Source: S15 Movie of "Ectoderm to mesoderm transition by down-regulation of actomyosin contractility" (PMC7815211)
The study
The authors compare ectoderm and mesoderm from early Xenopus gastrula embryos, as single cells and as tissue explants, and test what Rho/Rock signalling and two Rho regulators, Rnd1 and Shirin, do in them.

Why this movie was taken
It is the control ectoderm example for tests of tissue mechanics. A piece of the inner layer of the ectodermal animal cap is held at the mouth of a glass micropipette (inner diameter not given for this movie; pipettes were 100 or 125 µm). Suction of 250 Pa is applied, for about 4 min in the paper's example, then the pressure is set to 0. Brightfield, 5x objective, no fluorescent marker, single panel, one image per second. A text title card comes first; a clock, apparently min:s, is printed at top left and reads 07:28 in the last frame. The length of the scale bar is not stated for the movie (100 µm in the matching figure).

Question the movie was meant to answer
How does the shape of the explant at the pipette change over time, under suction and after the pressure is set to 0?

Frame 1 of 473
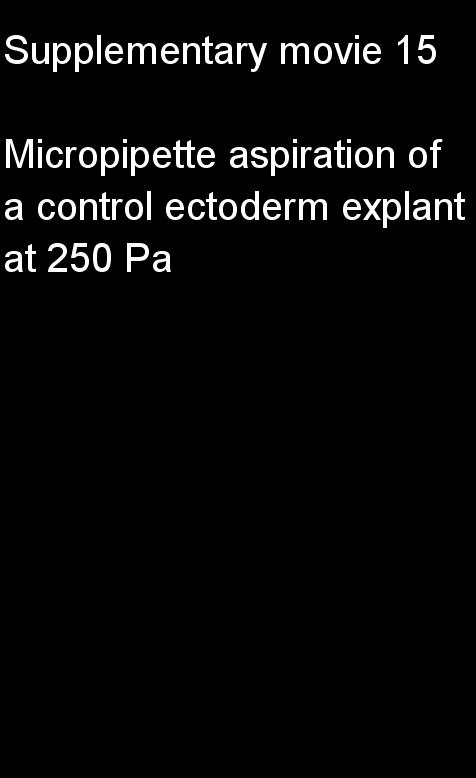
The system is the inner layer of the Xenopus gastrula's animal cap: deep ectoderm cells, yolky and loosely rounded, held together by cadherin-based and other contacts, with no epithelial sheet sealing this piece. Each cell carries an actomyosin cortex under its membrane. Rho, acting through Rock, promotes myosin contraction there, and cortical tension, lowered where cells adhere, gives the tissue an effective surface tension. In other work, embryonic cell aggregates round up like liquid drops over tens of minutes to hours, yet respond elastically to brief forces, because cells need time to exchange neighbours.

Suction at 250 Pa will test both behaviours. The tissue should enter the pipette if the pull exceeds its surface tension resistance; a fast initial entry would reflect mainly elastic stretching of cells, and a slower continued creep would reflect viscous flow, through cell deformation and probably rearrangement. When the pressure is set to 0, surface tension and stored elastic strain should drive retraction, while strain dissipated by flow would recover only slowly. As a control, this explant sets the baseline for judging altered Rho/Rock, Rnd1 or Shirin.

This frame is only the title card, so it shows no tissue, and the explant's starting state cannot yet be judged.

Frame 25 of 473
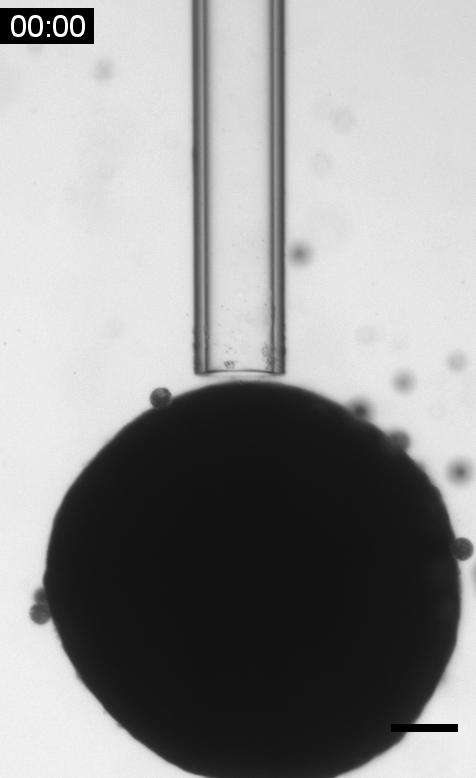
The ectoderm explant has already rounded up before the pull begins. At clock 00:00 it is a rounded mass about six pipette bores wide with a mostly smooth outline, as expected if cortical tension and cell-cell adhesion together give the tissue an effective surface tension that minimises its exposed surface. Rounding took place before recording, so its rate is unknown, and the slightly flattened flanks suggest it may not be complete. The pole farthest from the pipette lies outside the field, so its shape cannot be judged yet.

A few single cells lie at the surface or loose nearby. They are nearly spherical, which fits a contractile cortex with little or no adhesion to pull against; they were probably shed during dissection or handling.

The yolk-filled cells stacked through the explant block the light, so neighbour exchange inside it cannot be followed, and only the outline will report the response. The surface facing the pipette is still convex, with a narrow gap below the mouth and no tissue inside. This is the undeformed reference state for the later aspiration and release.

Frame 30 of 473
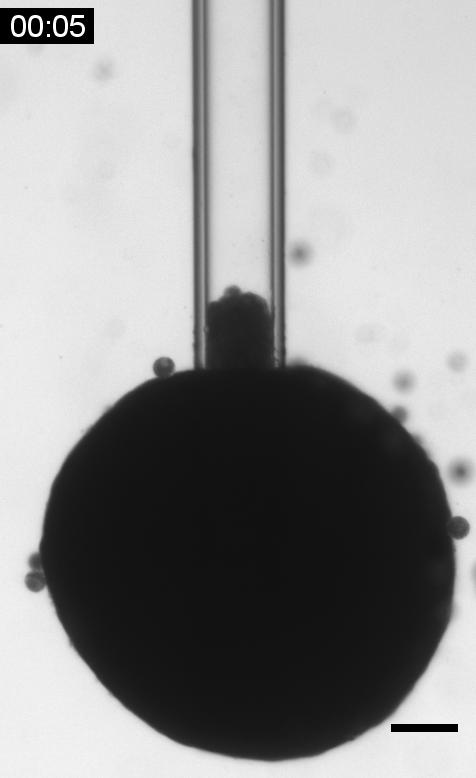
The ectoderm has yielded to the pull, almost at once. Through 00:04 the explant only drifts slightly toward the mouth, by about 0.04 inner diameters; then by 00:05 a tongue of tissue fills the mouth and reaches about 1.2 times the inner diameter. The whole explant has also jumped toward the pipette by about 0.3 diameters and met the rim, probably sealing it, while the rest of its outline stays nearly round, so the deformation is mainly local.

One second is too short for much of the neighbour exchange that lets tissue flow, so this jump is probably mostly elastic: cells stretch and their cortices and contacts are loaded, perhaps with some cells slipping past one another. Since the tongue is longer than the pipette radius, suction has overcome the surface-tension resistance at the mouth; whether it will keep creeping is not yet known.

The tongue's front is lumpy, with one cell protruding, consistent with individual cells retaining tense, rounded free surfaces rather than being smoothed by an epithelial sheet.

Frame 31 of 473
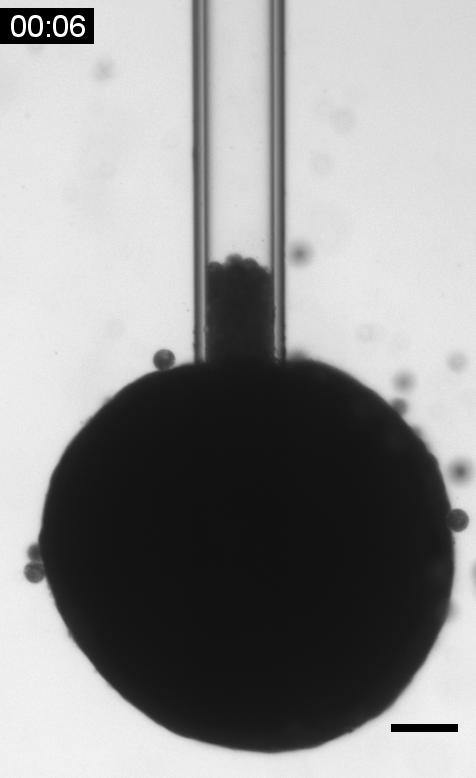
The ectoderm is still entering the pipette quickly, so the first jump did not complete its fast response. In one second the tongue lengthens from about 1.2 to about 1.7 inner diameters, a smaller gain than over the previous second. Deep cells probably continue to stretch and be squeezed through the mouth, held back by their viscous cytoplasm and by friction against neighbours and glass. This fits delayed elastic loading better than an instantaneous spring, although some slippage between cells or a pressure still building up could contribute.

The whole explant also shifts slightly toward the pipette, carrying its attached surface cells along, so a small part of the advance is bulk movement that presses the tissue harder against the rim. Its outline outside stays nearly round, keeping the large strain local.

Several rounded cells now bulge from the tongue's front, yet they stay attached: cell-cell contacts are withstanding this rapid pull, with no visible tear.

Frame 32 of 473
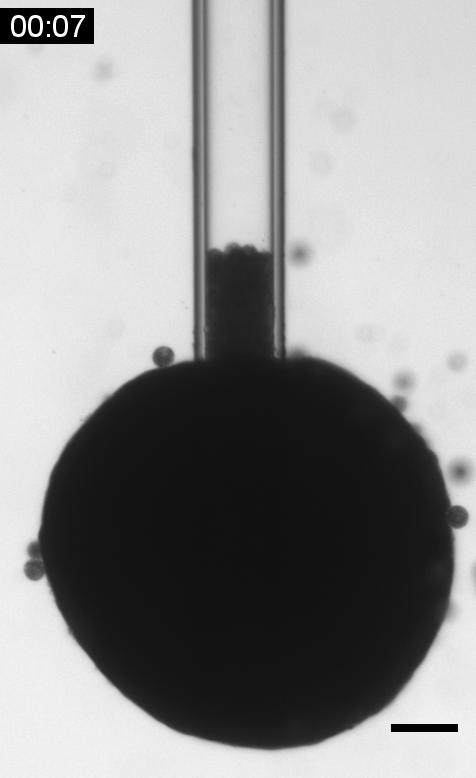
The ectoderm is still entering the pipette, but its fast response is fading. The tongue's front advances by about 0.2 inner diameters in this second, against roughly 0.5 in the previous one, and reaches about 1.8. Part of that is the whole explant, with its attached cells, moving slightly further toward the glass. Such slowing under a presumably steady pull fits delayed elasticity: stretched cortices and loaded contacts increasingly balance the suction while cytoplasm and cell-cell friction damp the motion. A few seconds cannot yet separate an approaching elastic limit from slower viscous creep.

The same bulging cells seem to lead the front in the same order, so no neighbour exchange is evident there. Cells along one wall, which had lagged, have nearly caught up and the front is flatter. Tissue now enters more like a plug, which argues against strong drag from the glass and suggests that adhesion is carrying the cells forward together.

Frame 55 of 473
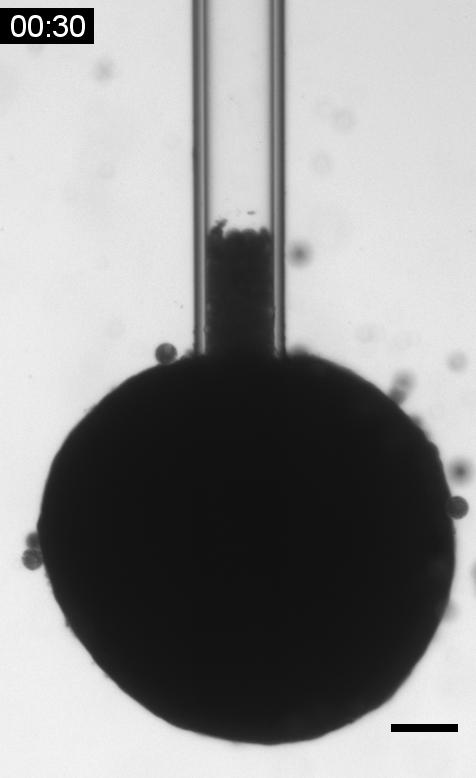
The ectoderm has finished its fast response and now holds nearly steady under suction. The tongue gains about 0.3 inner diameters, almost all by 00:11 to 00:15; its front then stalls until 00:30, or slips back marginally. Stretched cortices and cell contacts probably now balance most of the pull, favouring an approaching elastic limit, with any viscous creep too slow to see over 15 seconds. Adhesion or friction at the glass, a cortical contractile reaction, or falling suction could also hold the front, so the earlier argument against strong wall drag is weaker.

The explant outside keeps shifting slightly toward the pipette, its flank cells rising most clearly after 00:18, when the front has stopped. Tissue is therefore probably being pressed and reshaped around the rim rather than feeding the tongue.

An irregular clump and small fragments appear at the leading surface, probably material from a damaged cell; the neighbouring rounded cells stay attached, so the tissue itself has not visibly torn.

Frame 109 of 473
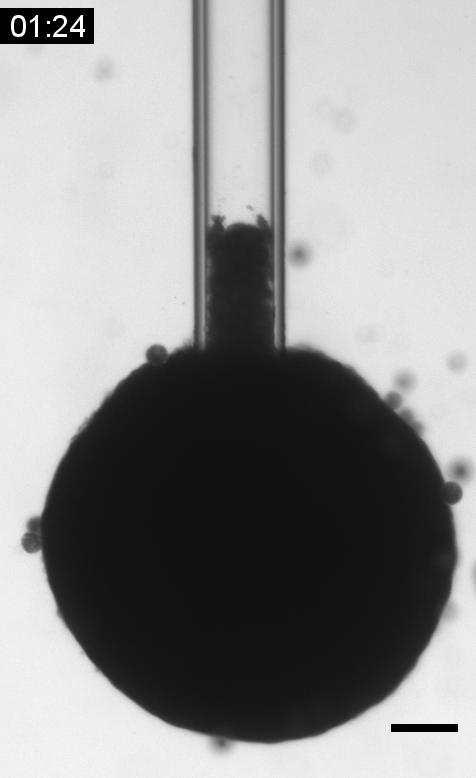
The ectoderm has not settled at an elastic limit; it gives way in the opposite direction briefly, then creeps. The centre of the tongue's front slips back by about 0.1 inner diameters until about 00:48 while material beside the glass stays in place and scalloped gaps open along both walls. The front then advances by about 0.2 by 01:24, for a small net gain. The late advance continues while the explant outside settles slightly away from the pipette, so it is probably real elongation. This weakens my earlier reading of a near-elastic plateau: slow viscous deformation of cells, perhaps with slippage, is now visible.

During the slip-back the explant moves toward the pipette, flank cells by about 0.15 to 0.25 diameters, which argues against simple loss of suction. Active contraction of a tongue held patchily at the glass could do this, but aspirated tissue in intact Xenopus gastrulae gave no evidence that loading triggers contraction (PMC3011006), so peeling from the wall or uneven release at the rim is as likely.

The cell bulges along the front's centre merge into one convex outline. Outside, both shoulders flatten, so the explant tapers toward the mouth, most strongly at about 01:10 to 01:18; this fits stress spreading from the mouth better than a one-sided contraction.

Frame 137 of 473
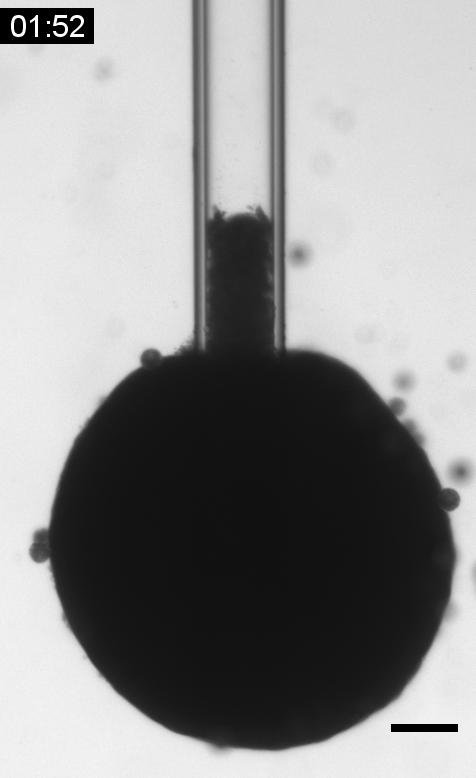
The ectoderm keeps creeping into the pipette, with no sign of a plateau by 01:52. The tongue gains about 0.14 inner diameters in 28 seconds, roughly its late rate in the previous interval, while the explant's far side moves the opposite way. The gain is therefore real elongation, best explained by slow viscous deformation of cells, perhaps with slippage. Material at the tongue's edges now advances with the centre, so patchy attachment to the glass is slipping or being remade rather than anchoring the tissue firmly.

Outside, the explant narrows by about 2% and lengthens along the pipette axis. The taper becomes lopsided: one shoulder rounds out again, while the opposite side keeps a flat facet that spreads toward its flank. The extra tongue holds far too little tissue to explain this, so the explant is probably changing shape. Stress spreading from the mouth, relaxing unevenly, or actomyosin contraction around one flank could do this, though slight rotation of an uneven mass is possible. The deformation is thus not purely local, and surface tension has restored only one side of the outline.

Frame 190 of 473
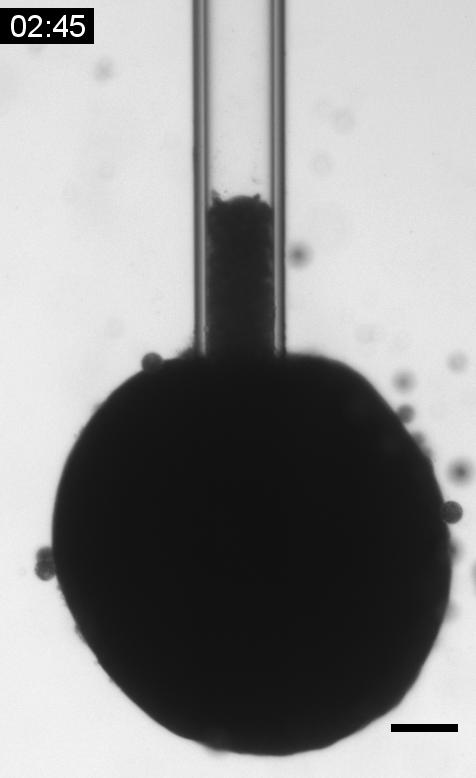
The ectoderm is now flowing into the pipette at a nearly constant rate. The tongue gains about 0.26 inner diameters in 53 s, essentially the pace of the previous interval, while the explant outside settles slightly away from the glass. The gaps along the walls nearly close, so the tongue fills the bore as it lengthens and fresh tissue must be entering, not just stretching. Elongation that hardly slows under a presumably steady pull fits viscous flow better than delayed elasticity, which should fade. Slow cell stretching, contacts slipping and perhaps neighbour exchange could all contribute, but the opaque tissue hides their shares. The leading cells stay together, though a few small fragments drift ahead of them.

Outside, the explant narrows by a further 1 to 2%, and its lower flank on one side straightens. Attached cells on both flanks move away from the pipette, farther than the rim-side shoulders or the far pole. Movement in the same direction on both sides argues against simple rotation in the image plane and favours surface deformation, probably from cortical contraction or spreading stress.

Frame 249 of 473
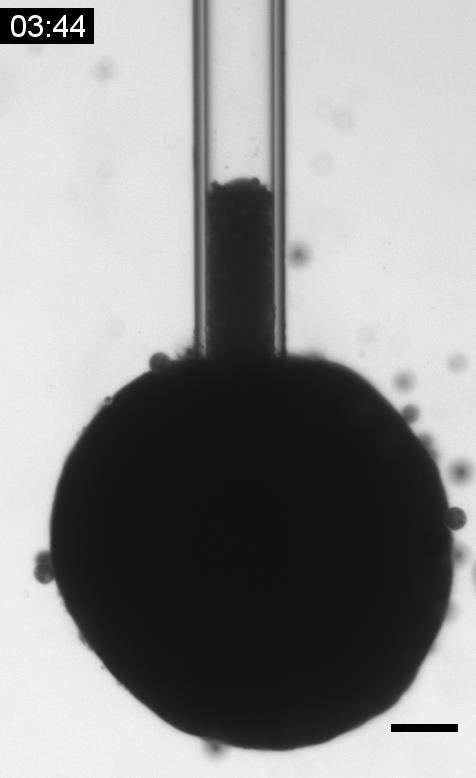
The ectoderm keeps flowing into the pipette at an almost unchanged pace for most of this interval, then slows. The tongue gains about 0.25 inner diameters in 59 s and reaches about 2.8, but from about 03:35 its pace falls to roughly a third. The long steady stretch still fits viscous flow under suction, because a delayed elastic response should have faded earlier. The late slowing could reflect weaker suction, growing friction along a longer tongue, or stiffening, and is too recent to tell apart. The front is one continuous convex surface, with only small bodies, smaller than whole cells, standing out near its edges; adhesion is therefore holding the leading cells together against the pull.

Outside, the explant partly reverses its earlier narrowing: it widens by 1 to 2%, and its far pole moves slightly toward the pipette. The rim-side shoulders do not rise, so this is reshaping rather than bulk movement. Surface tension may be rounding the mass, though relaxing contraction could also do so; the previous narrowing was thus not a one-way trend. A cell on one shoulder is carried along the surface toward the rim while flank cells edge away, suggesting that tissue near the mouth is being drawn inward.

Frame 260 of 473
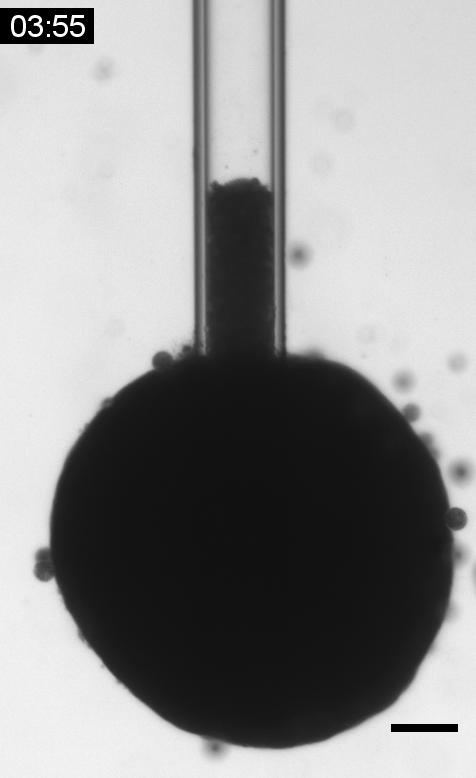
The ectoderm has almost stopped at the pipette, continuing the slowing that began about 20 s earlier: over these 11 s the tongue stays at about 2.8 inner diameters, where its steady pace predicts a gain of about 0.05. A pause this long looks like more than a flicker in the flow. Falling suction near the expected end of the pull could explain it, as could rising friction or tissue resistance.

In the last second the front slips back by about 0.01 inner diameters. That is tiny, but larger than its jitter over the preceding seconds, so it may be the first hint of elastic release. The tongue's sides stay pressed to the glass without new gaps, so no lateral relaxation is visible.

Outside, the far pole and the paired cells on one flank shift slightly toward the pipette, while the shoulder cell moves a little nearer the rim. With the front nearly still, this points to minor reshaping or settling against the rim, not tissue feeding the tongue.

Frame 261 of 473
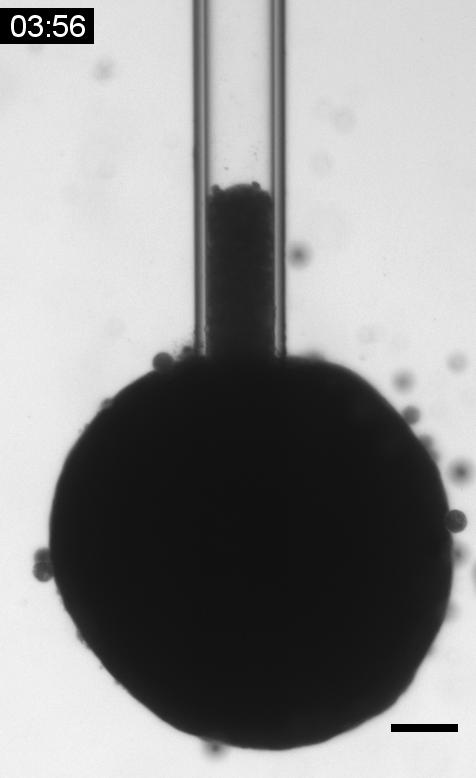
The ectoderm has begun to recoil clearly, most likely because the suction has just been released, though this movie does not mark the pressure change. In one second the tongue's front falls back by about 0.08 inner diameters, reversing the earlier creep and moving 15 to 20 times faster than its steady pace. Such speed leaves little time for neighbour exchange, so stretched cells and loaded contacts are probably giving back stored elastic strain, with surface tension at the front helping. Despite minutes of flow, the tissue therefore kept some recoverable strain, as a viscoelastic material would.

The front edges retreat along the glass with the centre, so wall adhesion does not hold them. Two small bodies near the edges, smaller than whole cells and probably fragments, lag slightly and protrude more as the tissue behind them withdraws.

Outside, the far pole and one flank's attached cells move slightly away from the pipette. This shift is smaller than the front's, so the tongue has truly shortened, and some of the pressing against the rim is probably easing.

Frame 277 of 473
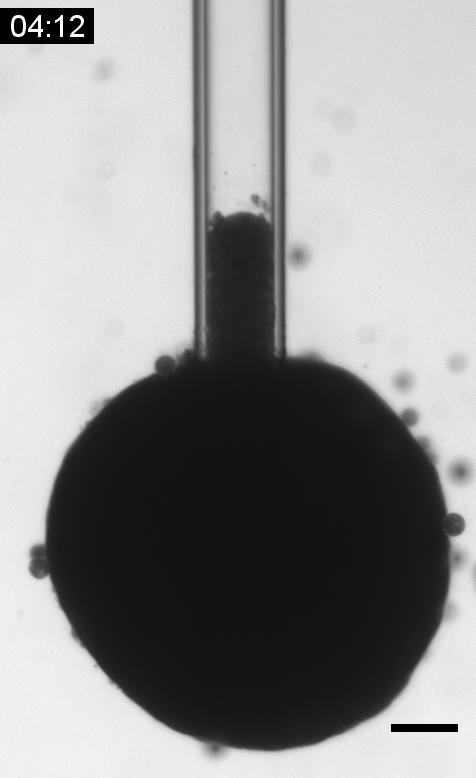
The ectoderm keeps recoiling, and the slowing pace suggests stored elastic strain is being spent. In 16 s the tongue's front retreats by about 0.4 inner diameters, to roughly 2.3, and its speed falls by more than half. The far pole barely moves, so this is real shortening. Sustained retreat makes release of the pressure more certain. Stretched cortices and contacts probably shorten against viscous cytoplasm and friction at the glass, while surface tension supplies a steadier pull that could dominate later.

The front becomes a more rounded dome and a small gap opens at its corner beside one wall, as expected if cortical tension is minimising the freed surface; most of the tongue's sides still fill the bore. One of the small bodies comes off the front and is left near the opposite wall, ahead of the dome, probably debris or a loosely attached fragment, while the main front withdraws together.

Outside, cells on one flank move toward the pipette and the cell on the other moves away, with a slight sideways shift. The explant is probably rotating slightly as its grip on the rim loosens.

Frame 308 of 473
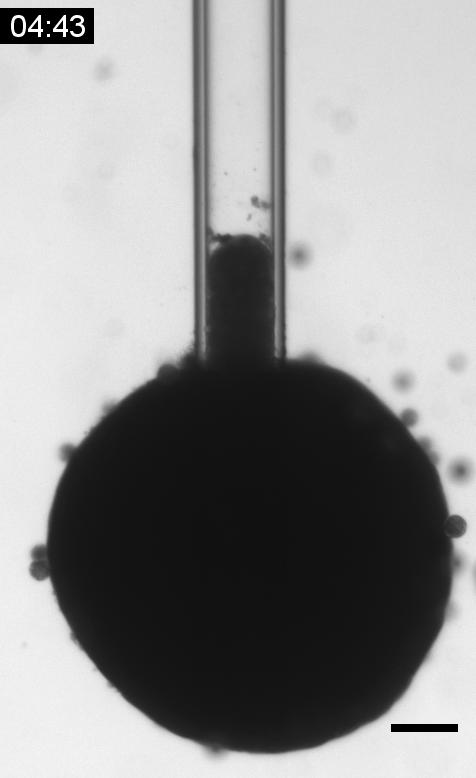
The ectoderm is shifting from quick recoil to slow retraction. The tongue shortens by about 0.3 inner diameters in 31 s, to about 2.0, and the second half yields less than the first. Stored elastic strain is probably running low, leaving surface tension to pull against viscous cells and wall friction. The far pole moves away from the pipette only slightly, so most of this is true shortening.

My early reading of the entry as mostly elastic now looks too strong: the tongue gained about 1.8 diameters within seconds but has lost only about 0.8 since recoil began. Cell slippage or rearrangement probably made much of that strain permanent, although friction or gradual pressure release could also slow recovery.

The front rounds into a dome and draws away from fragments or loose cells lagging at the walls, as cortical tension and adhesion would favour. Outside, the shoulder cell sinks into the outline while another emerges along the same flank, suggesting slight out-of-plane turning or surface reshaping rather than continued in-plane rotation.

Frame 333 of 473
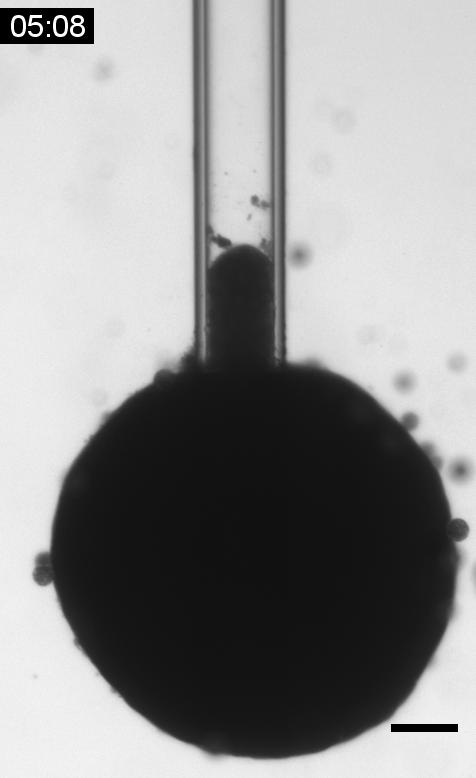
The ectoderm is still withdrawing, but more slowly: the tongue's front falls back by about 0.16 inner diameters in 25 s, to about 1.8, a lower rate than in the previous interval. About half of that may be bulk movement, because the far pole and the attached cells on both flanks also shift away from the pipette by 0.07 to 0.09 diameters. True shortening is therefore small, which fits elastic recoil giving way to surface tension working against viscous cells and wall friction.

The front narrows into a clearer dome and its edges peel from the glass, leaving a clump behind at one wall. Cortical tension and cell adhesion probably round it.

Outside, the explant also drifts sideways as a whole, so its grip on the rim is probably loosening. The recently emerged flank cell slides away from the pipette and disappears within the outline, while the paired cells only follow the bulk drift. This weakens my suggestion of out-of-plane turning and favours a loosely adherent cell rolling over the surface.

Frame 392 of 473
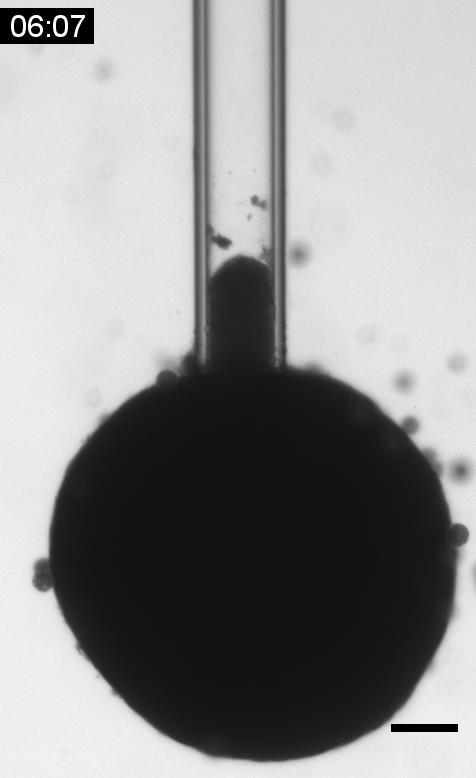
The ectoderm is now in slow retraction, with little of its fast recoil left. The tongue's front withdraws by about 0.17 inner diameters in 59 s, to roughly 1.65, at about half the previous rate, and most of this comes in the first 30 s. The explant also settles about 0.05 to 0.08 diameters away from the pipette, so only about 0.1 is true shortening. With stored elastic strain nearly spent, surface tension probably provides the remaining pull, slowed by tissue viscosity and friction or residual adhesion at the glass. More than half of the aspirated length remains about two minutes after recoil began, which supports the view that slippage or rearrangement dissipated much of the strain.

The front withdraws from the wall-bound clump, which stays almost in place, so that material is no longer moving with the tissue.

Outside, the pipette-facing shoulder on one side becomes slightly more angular. Surface tension alone should smooth it, so uneven cortical contraction or slight turning of the explant probably contributes.

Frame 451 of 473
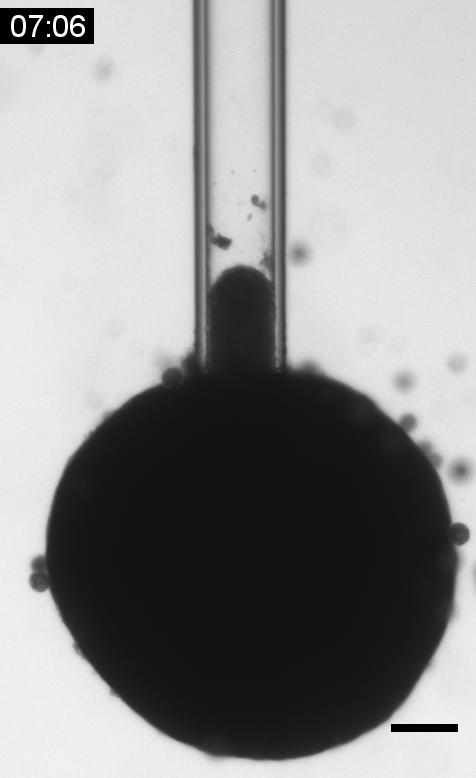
The ectoderm keeps withdrawing from the pipette at a slow, nearly steady pace. The tongue's front falls back by about 0.16 inner diameters in 59 s, to roughly 1.5, while the far pole shifts marginally toward the pipette. Nearly all of this is therefore true shortening, unlike in the previous interval. A pull that no longer fades fits surface tension better than the last of the elastic recoil, with tissue viscosity and friction at the glass setting the pace. The smooth dome persists, consistent with cortical tension and adhesion keeping the exposed surface small.

Outside, the explant widens by about 1%, mostly on one flank, whose paired cells move outward with it. The tongue returns far too little tissue to explain this, so the mass is probably reshaping, or turning slightly.

Cells attached to both shoulders move slightly toward the rim even as the tongue retreats. This weakens my earlier suggestion that such movement meant tissue being drawn into the mouth; surface contraction or loosely attached cells rolling could explain it.

